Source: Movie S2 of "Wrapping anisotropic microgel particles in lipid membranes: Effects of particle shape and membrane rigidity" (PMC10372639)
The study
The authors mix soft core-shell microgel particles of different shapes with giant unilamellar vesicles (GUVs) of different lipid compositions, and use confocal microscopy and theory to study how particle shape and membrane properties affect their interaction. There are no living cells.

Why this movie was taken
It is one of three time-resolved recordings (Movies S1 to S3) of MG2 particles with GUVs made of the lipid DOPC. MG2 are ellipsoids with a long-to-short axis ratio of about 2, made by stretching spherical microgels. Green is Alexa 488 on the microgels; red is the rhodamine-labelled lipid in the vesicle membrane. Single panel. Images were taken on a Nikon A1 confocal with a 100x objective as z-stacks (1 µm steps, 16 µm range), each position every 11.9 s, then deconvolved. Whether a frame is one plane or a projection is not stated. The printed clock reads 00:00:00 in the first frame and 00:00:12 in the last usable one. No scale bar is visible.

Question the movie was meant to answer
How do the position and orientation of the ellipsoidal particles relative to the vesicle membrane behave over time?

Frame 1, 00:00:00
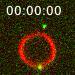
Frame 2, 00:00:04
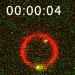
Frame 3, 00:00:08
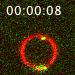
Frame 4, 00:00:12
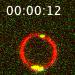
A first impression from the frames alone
A lipid-positive microgel appears inside the vesicle contour, then moves out to the membrane: possible deep wrapping followed by partial unwrapping. Seen: a free microgel lies outside in frame 1. In frame 2 it is absent, and a compact spot with both Alexa 488 and lipid signal lies inside the contour, at roughly 0.7 of the contour radius by eye on the contact sheet. The spot is at about 0.9 in frame 3 and within the contour in frame 4. The notes favour a particle diffusing on membrane above or below the section. Geometry strains that reading if the frame is one thin plane: a particle on a sphere seen at 0.7 of the radius must sit about 0.7 radius out of plane, several spot-widths away, yet it looks compact and the vesicle lumen is dark. Inference: a membrane-coated inward bud that becomes shallower would also fit and would mean wrapping is reversible on this time scale. A thick section, a projection, or a different particle remains at least as likely, and neither entry nor a neck was seen.

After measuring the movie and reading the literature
Particle seemingly inside vesicle: probably an off-centre slice
In one movie of three, one soft particle seems to sit inside a lipid vesicle and then at its edge; this is most simply a particle on the curved surface just outside the imaged slice, and the movie does not show wrapping followed by unwrapping.

When a particle sticks to a vesicle, the membrane may hold it at the surface or fold around it. In this movie one lipid-positive microgel seems to be inside the vesicle and then at its edge. Was it wrapped and released? The deciding test, its 3D distance from the membrane in the raw z-stack, cannot be run here, so the cause stays untested.

Seen: one spot, in 1 of 3 movies, at 0.73, 0.86 and about 0.96 of the ring radius in frames 2 to 4. In frame 2 it is about 1 um inside. Its lipid signal there is real: the free microgel shows no R-B excess, while the frame 2 spot stands above every other angle at that radius. Whether one particle is followed from frame 1 to frame 4 is not shown.

Inferred: the spot is on the curved surface, out of an off-equator section. It is half as bright when it looks deepest and recovers as it nears the ring. The ring radius grows, the bottom cluster doubles in brightness, and the paper's 'before' image of this vesicle shows a smaller ring, as expected if the section shifts. With the section at 0.7 to 0.8 of the sphere radius the spot need be only about 0.7 to 1.0 um out of plane.

Several measurements do not help this reading. The model predicts a dimmer frame 2 spot (0.13 to 0.36 of frame 4) than measured (0.46 to 0.55) whenever it fits the ring width. The ring width stays constant as the radius grows, and Movie S3 has a similar width. The spot also resembles deep-wrapped particles in Figs. 4B, S8A and S9B, so a deep-wrapped particle in frame 2 and a different one in frames 3 and 4 is a serious rival. I give the off-section reading about 70% and two particles about 15%.

Wrapping followed by unwrapping is weaker still, about 4%. No neck or dent is seen, and the axis is not clearly perpendicular. The paper finds deep wrapping at two hours, places it outside these movies' time frame, and models a barrier of tens of kBT. Movies S1 and S3 do not repeat the sequence (0 of 2).

The source shows the start and end but not frames 2 and 3. The nearest published motion, overshoot and recoil of dumbbells, ends with the particle inside, unlike frame 4. Nothing new is established.

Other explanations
Shares are judgement, not calculation, and sum with the best explanation to 100%.
A. Two particles: a deep-wrapped one in frame 2 and a different, surface-adsorbed one in frames 3-4: about 15%. For: Figs. 4B, S8A and S9B show deep-wrapped MG2 about this far inside DOPC-rich membrane; lipid excess in frame 2 only; identity unproven. Against: it needs one to leave and another to arrive close by within one frame; half brightness.
B. One particle wrapped deeply, then partly unwrapped: about 4%. For: depth 0.9-1.2 um and lipid signal fit a deep-wrapped ellipsoid. Against: no neck or dent; axis not perpendicular; half brightness; Fig. 5C, read by eye, has a barrier near 55 kBT for wrapping and near 70 kBT for unwrapping at zero tension, though that is for one modelled adhesion strength; the paper's stable end state is deep-wrapped.
C. Inward overshoot and recoil during engulfment, as reported for dumbbells and spheres: about 4%. Against: the frame 4 spot is on the membrane, not inserted.
D. Local dent, vesicle shape change or motion during the scan: about 7%. The local ridge shifts by about 1 to 1.5 px from the fitted ring, which cannot by itself give a 4.3 px offset.
Full-stack projection is disfavoured: lumen/ring R-B ratio is 0-0.05.
Frame 1 to 2 identity: the 4.1 um step is possible by free diffusion (about 2.9 um rms in 4 s) but not shown.

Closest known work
Nearest: PMC10214445 (passages opened): dumbbells on GUVs with depth and tilt against time; inward overshoot to about 1.5 ds, recoil to about 0.7 ds, also for spheres. Same: inward then outward motion. Differs: part of engulfment with essentially irreversible adhesion, and the particle ends inside.
PMC10372639 (source, opened in part): same particles and lipid; static deep wrapping and side-on adsorption; no unwrapping in the passages read.
PMC11025115 (passages opened): rods on GUVs; spontaneous tip-to-side transitions one way only; reversal with a magnetic field; no spontaneous return from full wrapping in the passages read.
PMC12548353 (passages opened): microgel wrapping simulations, no experiment.
PMC12636076, PMC9813155, PMC4311713: search openings only.
Left as new: nothing established.

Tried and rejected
Raw red as a lipid measure: rejected, replaced by R-B with the free microgel as negative control. Ring width as proof of section height: rejected (Movie S3 similar; no shrinkage with growing radius; lateral blur also widens the ring). The first blurred-sphere model was re-run on a finer grid with sharper axial and broader lateral blur: the order of brightness holds, the size does not fit fully. My earlier note that bright frames are near clipping was wrong: at most 1 pixel. Fitted-circle offsets in Movie S1 not used (double ring, 8-9 px wide). Spot width does not measure defocus after deconvolution (inference). Searches found no experiment reporting spontaneous unwrapping on GUVs; short result lists make that weak evidence.

